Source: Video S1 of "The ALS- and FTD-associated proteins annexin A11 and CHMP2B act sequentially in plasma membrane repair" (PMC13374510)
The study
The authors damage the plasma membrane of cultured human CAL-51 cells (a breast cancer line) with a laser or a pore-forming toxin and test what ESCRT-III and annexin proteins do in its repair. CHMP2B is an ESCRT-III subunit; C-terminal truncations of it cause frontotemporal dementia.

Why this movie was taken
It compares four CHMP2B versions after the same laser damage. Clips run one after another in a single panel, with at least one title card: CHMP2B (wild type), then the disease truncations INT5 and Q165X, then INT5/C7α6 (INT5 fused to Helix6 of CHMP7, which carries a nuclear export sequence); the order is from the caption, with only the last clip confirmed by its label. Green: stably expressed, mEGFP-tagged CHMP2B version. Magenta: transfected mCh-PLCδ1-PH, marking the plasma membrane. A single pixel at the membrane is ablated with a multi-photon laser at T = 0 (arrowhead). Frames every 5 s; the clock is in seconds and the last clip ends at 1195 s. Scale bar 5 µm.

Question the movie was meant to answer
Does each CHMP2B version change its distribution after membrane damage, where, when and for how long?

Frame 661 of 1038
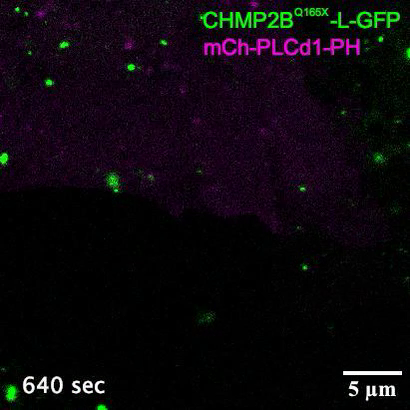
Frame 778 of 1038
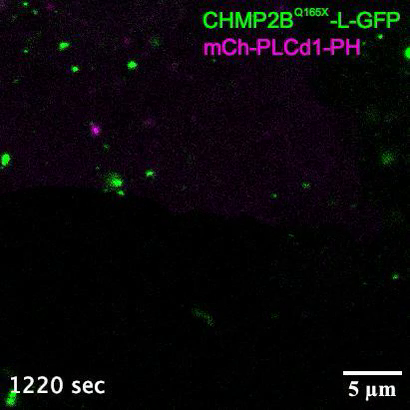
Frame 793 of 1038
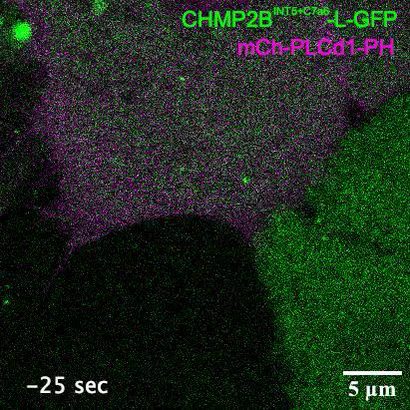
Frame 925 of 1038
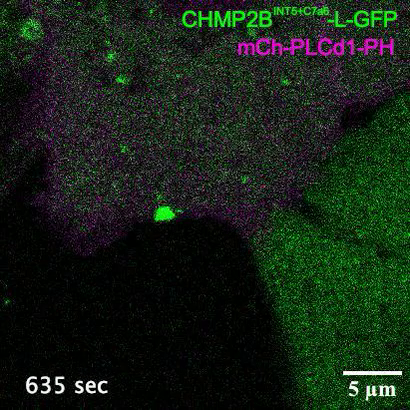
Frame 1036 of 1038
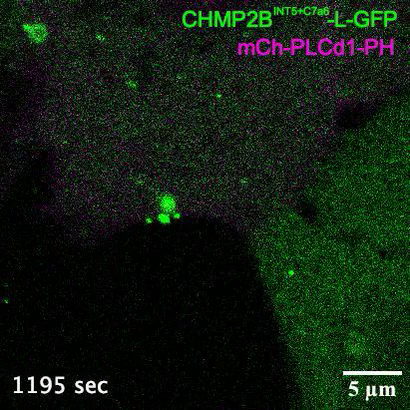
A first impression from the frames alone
Retained deposits have a repeated two-part layout: a larger inner body and small bright spots on the margin side. Seen: by about 440 s the Q165X deposit has a broad inner body with a small bright spot between it and the margin, kept to 1220 s. INT5/C7α6 ends with a large round body inside and smaller pieces along the edge. Inference: the edge spots may be stalled buds or necks at the plasma membrane, with the inner body made of internalised membrane or excess polymer. Wild type at the same kind of site sends material outward instead. This suggests a blocked shedding step as well as slow disassembly.

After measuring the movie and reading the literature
Stuck repair deposits split, without a shared layout
In two of three wounds with a persistent mutant repair protein, the deposit ends as a larger body inside plus pieces nearer the cell edge, but the third is arranged differently and what the pieces are was not tested.

The deciding tests could not be run: surface access of each piece, EM of mutant wounds, and many wounds per version. What follows is one wound per version.

After a laser wound, wild-type CHMP2B gathers at the membrane and leaves. The disease truncations lack the VPS4-binding motif and stay. The first reader noted two stuck deposits ending as a larger inner body with small spots towards the cell edge, and proposed stalled buds.

The late pattern is there in 2 of 3 non-disassembling wounds. In Q165X an edge spot is visible from roughly 400-480 s to the end; at frame 771 the body is 0.95 um inside the margin and the spot 0.46 um. After frame 720 every resolved smaller piece is nearer the margin, and control boxes hold none. In INT5/C7a6 one mass begins to split near 715 s, leaving a body at 1.23 um and three pieces at 0.4-0.5 um, the largest with 43% of the body's green.

Several measurements go against a repeated layout. INT5 has its main body at the margin early, with pieces nearer the margin in only 0.08 of cases, and nearly level depths later. Over whole clips the fraction is 0.64 in Q165X, 0.71 in C7a6 and 0.37 in INT5, and in C7a6 it falls late to 0.64. The two fitting wounds reach their form differently: break-up in one, an added spot in the other. In other movies, 0 of 9 wild-type wound clips clearly show the layout by eye and 1 of 9 partly does; none contains these mutants.

What the pieces are is untested. The membrane marker gave answers that changed with the background chosen. One confocal plane cannot separate a bud neck from a vesicle. The contrast with outward release in wild type is not shown by my measurement, because the box held signal before the wound.

The meaning is already in the paper: truncated forms fail to turn over without VPS4 binding, ANXA11 is retained at their puncta, and protrusions are not released. Figures 1G and S3E display these very wounds without comment on layout found in the text. Figures 2, 3, 4, 7 and S4-S7 were not viewed as images. Stalled ESCRT-III at virus buds after VPS4 loss is known (PMC4073282).

I judge variable break-up or growth of a non-disassembling deposit most likely, at about 45%; stalled edge necks about 20%; a moving margin about 20%. Next: score piece depth in the deposited wounds (11-12 per mutant version), then EM of mutant wounds.

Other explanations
1. Edge spots are stalled plasma-membrane necks or buds, and the inner body is internalised membrane or excess polymer (first reader): about 20%. For: the paper places wild-type CHMP2B at the base of annexin protrusions bearing collared 50 nm buds, and ANXA11 stays with mutant puncta 2 h after toxin. Against: 1 of 3 wounds is arranged otherwise; no PH-positive protrusion was noticed outside the Q165X or C7a6 margin; green outside did not rise above reference. Test tried, undecided: PH excess per green was 0.24 at the Q165X edge spot against 0.10 in the body with a local ring, 0.05 at one endosome, but 0.03-0.16 against 0.05-0.10 with an interior baseline. The ring crosses the cell edge; bleed-through was not calibrated.
2. Geometry: the margin moves outward around a fixed deposit: about 20%. For: C7a6 margin moved about 0.5 um outward; in INT5 cell area spread past the deposit. Against: the Q165X margin changed by about 3 px and returned.
3. Out-of-plane parts or a neighbouring organelle in a single confocal plane: about 10%. For: a PH-positive punctum near the Q165X wound was counted as a second piece early. Against: the edge spot stays beside the body through tens of frames.
4. Noise or saturation: about 5%. Against: valleys at 0.43-0.46 of the lower peak, control boxes empty.

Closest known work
Nearest, opened: PMC13374510 (source). Same wounds displayed; persistence and failed release reported. Left as new: only a description of piece order in 2 of 3 wounds.
PMC4073282 (opened, passages only): VPS4 depletion traps ESCRT-III filaments around nascent HIV Gag assemblies. Same: ESCRT-III stalled at budding sites without VPS4. Differs: EM of virus buds, no wound, no two-part deposit.
PMC13762749 (opened, passages only): persistent circumferential VPS-32 assembly round large wounds in worm skin, from puncta that fuse and coalesce. Differs: large wounds, wild-type, and VPS-4 loss lowers accumulation.
PMC6491720 (not opened, abstract opening): annexin A7 and ALG-2 in ESCRT-III repair.
PMC6262218 (not opened, abstract opening): mutant CHMP2B stays on endolysosomes, unable to recruit VPS4.
PMC8033747 (not opened, abstract opening): CHMP2B binding is enhanced by PI(4,5)P2.

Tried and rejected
PH marker as a test of membrane identity: answer depended on the baseline; a check crashed after its first window, so C7a6 and INT5 ring ratios were not obtained, and two of its three endosome positions held no bright green signal. Green outside the margin: Q165X 0.70 against 0.86 reference, C7a6 3.54 against 3.30 late, so no rise. Wild type: the box held signal before ablation (5.96 at -20 s, then 2.7, then about 6.5), so outward release is not shown by measurement, though a faint cloud is visible by eye. Wild-type piece segmentation in Video S1 gave 11 frames, probably mixed with nearby endosomes, so not used, though 0.91 of its pieces were nearer the margin; taken at face value that would mean the order is not specific to mutants. The first ANXA7 crop missed part of the wound; judged from a check. The margin script stopped before the last C7a6 frames. Literature search covers openly licensed papers only.

